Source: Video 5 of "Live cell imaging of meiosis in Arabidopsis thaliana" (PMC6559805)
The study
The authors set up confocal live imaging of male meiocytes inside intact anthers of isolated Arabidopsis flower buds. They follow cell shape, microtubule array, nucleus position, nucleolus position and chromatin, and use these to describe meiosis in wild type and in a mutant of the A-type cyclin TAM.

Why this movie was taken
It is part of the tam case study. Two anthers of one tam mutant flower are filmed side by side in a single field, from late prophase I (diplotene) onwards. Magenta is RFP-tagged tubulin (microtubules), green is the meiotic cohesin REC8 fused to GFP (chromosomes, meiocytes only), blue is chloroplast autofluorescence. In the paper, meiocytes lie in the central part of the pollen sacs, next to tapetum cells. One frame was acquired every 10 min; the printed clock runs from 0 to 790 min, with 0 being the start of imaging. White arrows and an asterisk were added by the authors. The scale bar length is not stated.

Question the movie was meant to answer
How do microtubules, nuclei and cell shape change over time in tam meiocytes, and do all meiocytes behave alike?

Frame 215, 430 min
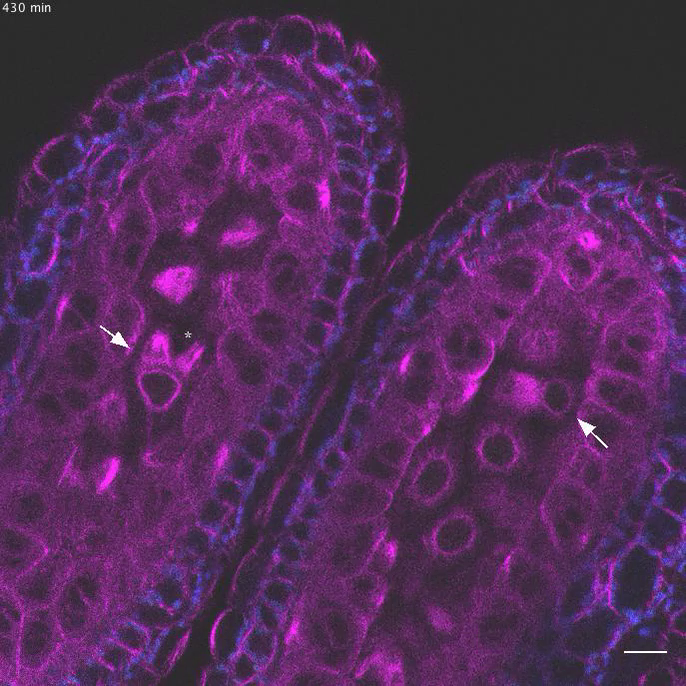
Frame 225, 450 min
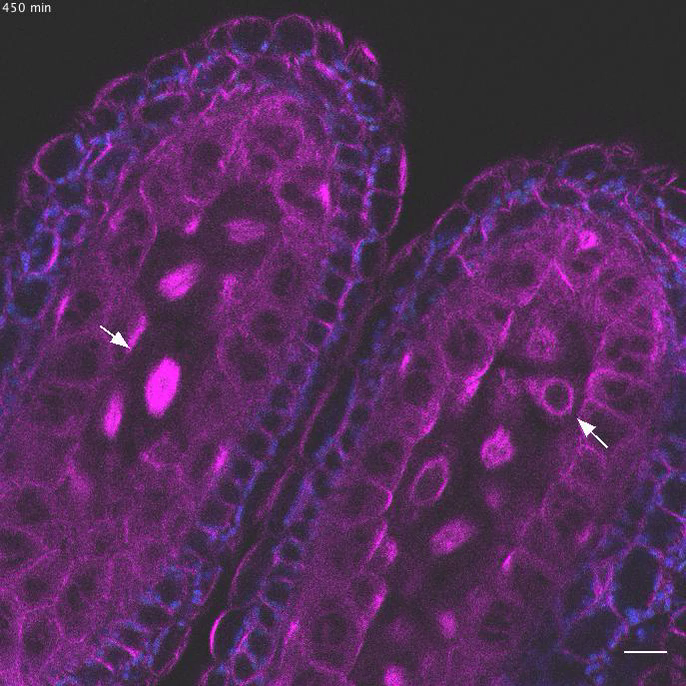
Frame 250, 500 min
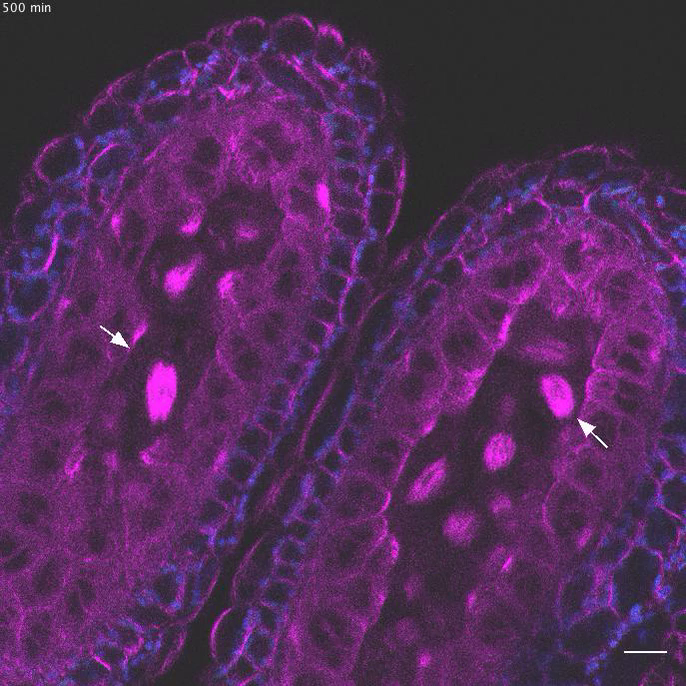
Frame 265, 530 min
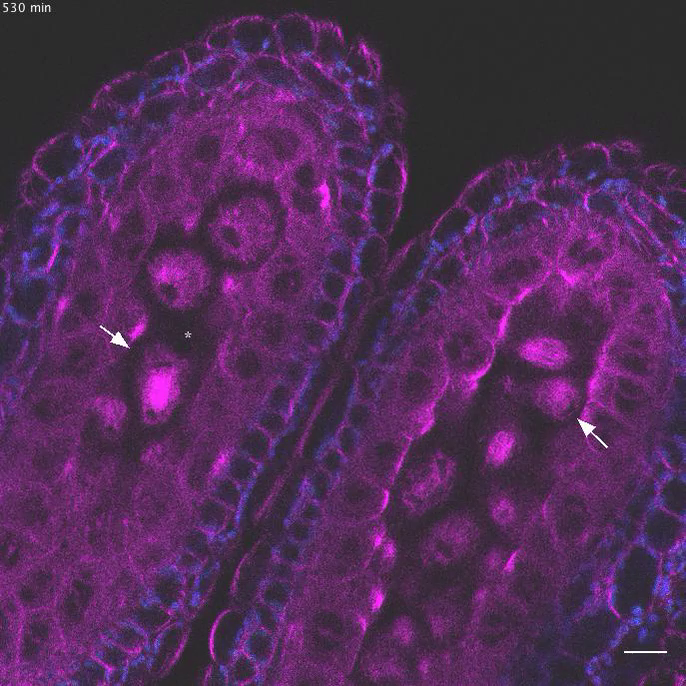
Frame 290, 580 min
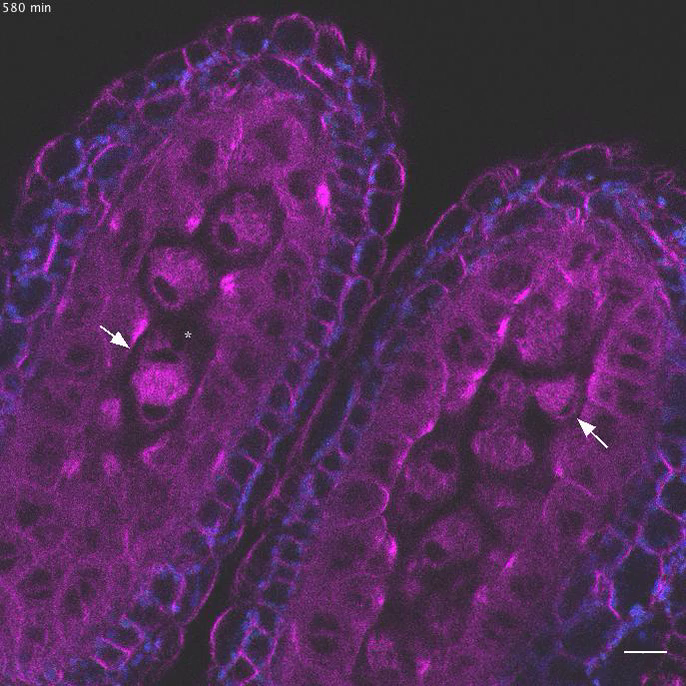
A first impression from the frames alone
The cleft between the two prongs may be a premature, incomplete cytokinesis made before nuclear envelope breakdown. Seen: between 400 and 430 min the cap splits into two tubulin bundles with a dark cleft between them, while a sharp ring still surrounds a tubulin-free nucleus. The spindle then forms further from the tip. After spindle dispersal, a dark indentation remains near the same place: a small tubulin protrusion lies beside it around 560 min, and the tip-ward daughter looks notched on that side at about 650-690 min. Known: phragmoplasts are paired microtubule arrays flanking a tubulin-poor midline where wall is laid down, and CDK activity normally restrains them. Inference: loss of TAM may allow a local phragmoplast-like programme and a wall stub outside an intact prophase nucleus, leaving a lasting scar. Earlier notes treated the prongs as transient. Their possible structural legacy is the new point.

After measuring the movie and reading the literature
Lasting cleft in one tam mutant meiocyte
In one mutant pollen mother cell, a dark cleft opens between two microtubule bundles just before the nuclear envelope breaks down and stays in the same place for about six hours; it looks somewhat more like an infolding of the cell edge than the micronucleus the authors suggested, but no wall or membrane was imaged.

The claim that the cleft is an early, incomplete cell division cannot be tested here: no membrane, cell-plate or callose marker was imaged, only one focal plane is shown, and the count is one cell of one, with no repeat.

What is seen is solid. tam pollen mother cells build extra microtubule bundles before the nuclear envelope breaks down. In the marked cell of the left anther the bundle cap splits into two prongs, and the cleft between them deepens from 390 to 430 min while the nucleus still excludes tubulin. A dark pit then stays within a few pixels of one position through metaphase and telophase to the dyad at 790 min. The place was bright cytoplasm before 400 min. The later notch in the tip-ward daughter is, in this plane, the same feature as the early cleft.

The authors noticed it. Fig. 8B and the Video 5 legend mark it as a potential micronucleus, and the text says such dark areas appear before envelope breakdown and are clear after telophase I. The pixels fit that only moderately. Against it, the pit survives metaphase, when the main nucleus no longer excludes tubulin; on average it is darker than both daughter nuclei (52 against 62 and 64); and until about 660 min a path of near-gap intensity joins it to the gap between cells. For an enclosed body, the mouth looks closed at 670-690 min, the pit is slightly darker than the gap, and single nuclear readings come close to it. The chromosome channel is too weak to decide. I favour an infolding of the cell surface, with micronucleus and vacuole still open.

Whether the infolding is a built wall is a further step, and most evidence here does not favour it. By eye the prongs form a V converging on the nucleus, unlike the flat paired bars of the real division at 640-660 min. A place beside the other arrowed cell darkens in a similar way without any split, so retraction alone can open dark gaps. Video 4 has cells with paired bundles but cannot be tracked, and wild type could not be scored.

The nearest precedent is cycb3;1, with incomplete ectopic walls from prophase I; the same study reports none misplaced in tam. A wall stub here would contradict that, and I put it at about one in five. What remains new is modest: in one cell, the authors' potential micronucleus is a stationary cleft open to the outside for hours.

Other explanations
1. Potential micronucleus (authors' reading), about 0.25. For: round, partly rimmed by tubulin at 670-690 min; the authors had z-stacks. Against: it persists through metaphase while the main nuclear exclusion vanishes at 440 min; darker than the large nuclei on average, although blur should brighten a small body; opens to the gap for hours.
2. Vacuole or other tubulin-free organelle, about 0.15. For: very dark, late enclosure. Against: fixed while spindle and nuclei move; joined to the gap earlier.
3. Passive lobing or retraction without wall synthesis, about 0.35 (the larger part of the best explanation). For: gaps darken generally as meiocytes round up, and a place beside the right arrowed cell darkens likewise. Against: narrow and stationary, does not relax.
4. Artefact of focus, drift or overlay, about 0.05. Against: stationary in over 30 independent images; the asterisk lies about 12 px away and is not the pit. A single plane could still hide the true three-dimensional shape.

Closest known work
PMC3649987 (opened, passages), nearest: cycb3;1 meiocytes carry incomplete ectopic wall-like structures from prophase I, with wall invaginations by TEM; about 4% in sds, almost 40% in cycb3;1 sds. Same: premature incomplete wall in a meiotic cyclin mutant. Different: fixed cells, other cyclins, and it states that no irregular wall location was detected in tam, which counts against a wall here.
PMC6559805 (source, opened): the same cell and dark area, read as a potential micronucleus.
PMC4234643 (opened; no match for cytokinesis, cell wall, callose, micronuclei, microtubules, phragmoplast).
PMC2887465, PMC3406007: search hits only, not opened.
Left as new: one tracked cell whose dark area stays put through metaphase and is continuous with the gap, which weakens the micronucleus reading.

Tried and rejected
Overlay: asterisk and pit are at different positions. Drift: at most 1 px before 720 min. Chromatin test by green: uninformative, because it does not detect the main nucleus. Second case beside the right arrowed cell (537,420): rejected as a repeat, an ordinary wide junction between cells. Repeat in Video 4: cells seen, not trackable. Not done: quantitative bundle orientation in the prongs; Video 2; a scored wild-type control.

